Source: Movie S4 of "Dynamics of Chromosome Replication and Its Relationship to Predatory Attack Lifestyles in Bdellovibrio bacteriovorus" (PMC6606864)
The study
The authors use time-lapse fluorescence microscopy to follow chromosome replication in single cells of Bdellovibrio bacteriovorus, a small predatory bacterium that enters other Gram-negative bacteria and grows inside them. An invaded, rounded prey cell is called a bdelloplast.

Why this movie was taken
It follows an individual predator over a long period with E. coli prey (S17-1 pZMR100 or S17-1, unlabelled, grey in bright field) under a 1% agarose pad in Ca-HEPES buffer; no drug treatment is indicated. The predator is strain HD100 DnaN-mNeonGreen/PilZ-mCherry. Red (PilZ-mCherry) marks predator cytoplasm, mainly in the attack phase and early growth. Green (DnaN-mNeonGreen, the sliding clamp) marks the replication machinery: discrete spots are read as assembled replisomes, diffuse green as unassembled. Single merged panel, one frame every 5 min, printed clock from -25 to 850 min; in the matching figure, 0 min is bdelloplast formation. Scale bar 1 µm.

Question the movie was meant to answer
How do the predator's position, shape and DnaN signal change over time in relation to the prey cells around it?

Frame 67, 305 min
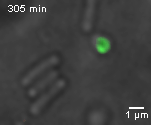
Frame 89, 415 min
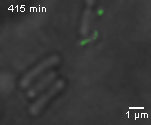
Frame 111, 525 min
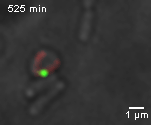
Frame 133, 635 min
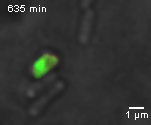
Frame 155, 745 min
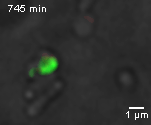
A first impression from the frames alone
PilZ-mCherry returns in a cell that still has replisomes, giving a mixed attack-phase and growth-phase state. PilZ-mCherry was undetectable from 145 min through the first exit, reappears at 455 min and strengthens to about 530-545 min inside the new host, while bright DnaN spots persist and multiply by 575 min. PilZ-mCherry is described as mainly an attack-phase and early-growth marker, and attack-phase cells do not replicate, so the two programmes overlap here. The rise begins some 40 min after exit, around contact with new prey, so release from prey and contact with prey are both possible triggers. Chromophore maturation would delay the signal in either case.

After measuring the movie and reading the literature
Red cell label returns while DNA copying continues
One predatory bacterium that left its first host without dividing regained its red cell label about 40 minutes later, while DNA-copying spots were still visible. This is probably the usual recovery of the label after leaving a host, but that was not tested.

What could not be tested comes first. One filament in one movie shows this. No movie follows normal progeny until their red label returns, and there are no split channels for this cell and no attack-specific reporter. Cause and trigger are therefore open.

Bdellovibrio normally grows as a filament inside prey, copies its chromosome, septates, and leaves as non-replicating hunters. Here one predator leaves its first host unseptated, keeps its replisome spots, and enters a second host. The finding is that PilZ-mCherry returns while those spots remain.

The pixels support it. The filament has no red pixel in any of 12 frames from 395 to 450 min. Red starts at 455 min (55 px), covers 262 px at 475 min and 493 px at 545 min, peaks near 565 min, then fades. DnaN foci persist throughout. Bright-field sharpness is flat across the onset, strong green alone gave no red in the first host, and the display scale does not change. Two cautions: the display has a floor and coarse steps, so 'absent' means 'below the floor', and no other red cell passes between 310 and 450 min to check the channel.

The meaning is less secure. Red also fades during ordinary growth, overlapping early replisomes in Movie S2 and in a second predator in this movie. Progeny of both normal cycles followed to break-up lack clear red at the end (S2, also Fig. 1; S3), except one S3 frame with a patch that I attribute to a bystander. Since free predators are red, label presumably returns after exit. The filament's lag of about 40 min fits S3 progeny that remain dark for 35 min, but their recovery is not seen. The unusual part, retained replisomes, is the authors' own report, as is early replication in quickly re-invading progeny (n = 39).

Red does not equal 'attack programme'. PilZ is Bd0064, localised 'nearly constitutively' and used elsewhere as a constitutive cytoplasm label. Against that, this fusion visibly fades in growth, so some phase dependence, dilution, turnover or bleaching is real; S1 suggests some bleaching, S2 and S3 argue against bleaching alone. Exit and prey contact are too close to separate.

The source pictures the return in Fig. 4G-I without comment in the text read, and its model draws the predator red at every stage. I found no other paper describing it. It is a real detail of a published rare event, best read as another instance of incomplete reset. That exit-linked expression and replication shutdown are separable is not excluded, but rests on one cell and one protein fusion.

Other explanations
1) True mixed programme, attack-phase genes on while replicating: about 0.2. For: label absent in growth, back after exit (1 cell). Against: Bd0064 is described as localised nearly constitutively and Bd0064-mCerulean as constitutively fluorescent within bdelloplasts. That label was another fluorophore; loss of red here in growing cells shows this fusion's visible signal is not constant.
2) Weak label always present but below the display floor, as the whole cause: about 0.1. For: hard floor and 14-level steps; growth dilutes label. Against: smooth rise over about 110 min to about twice a free predator's sum. The floor certainly affects the apparent onset.
3) Focus, bleed-through or scaling: about 0.05. Against: flat sharpness, fixed levels, strong green without red. No in-frame red control at 310-450 min.
Loss of red by bleaching (about the earlier loss, not the return): S2 red is flat for about 23 frames before falling, and S3 bystanders are red while the growing cell is dark, against bleaching alone; the bystanders may be different cells entering the field. S1, imaged every minute, halves in about 27 frames before invasion, for bleaching. A contribution is likely.
Trigger: release and prey contact are 10-20 min apart with maturation lag unknown; not separable.

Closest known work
Nearest: PMC6606864 (source, opened). Same cell; red return is pictured in Fig. 4 but not discussed; early replication of re-invading progeny is the same principle. Left as new: only the timing, i.e. label below the floor through exit and contact, then rising from 455 min with foci present.
PMC7186360 (opened at search words): Bd0064-mCerulean as constitutive cytoplasm label; no released filament; weakens the attack-phase reading.
PMC11318664 (opened at search words): review restating the rare two-host cycle; no label comment in the passage.
PMC3627812 (opened at search words; abstract): attack and growth transcriptional programmes largely mutually exclusive in bulk; no text match for Bd0064; not single cell.
PMC10294633 (opened at search words): other reporters (DnaN, ParB, FtsZ), no PilZ match.
PMC6985089, PMC6717892, PMC6733907, PMC4876506, PMC3818213 (opened at search words): nothing on Bd0064 timing or a filament re-entering prey.

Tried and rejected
Bleed-through, changing scale, duplicate frames, focus step at onset: rejected. Red spikes at 115 and 135 min, and red at 250-260 min, are other cells, separated by position. Bleaching alone not favoured. Normal progeny regaining red: looked for in S2 and S3 but both end too soon. Fig. 1 and Movie S2 appear to be the same cell, so I count them once. Seven searches found no earlier report; older closed literature on premature release was not reachable.

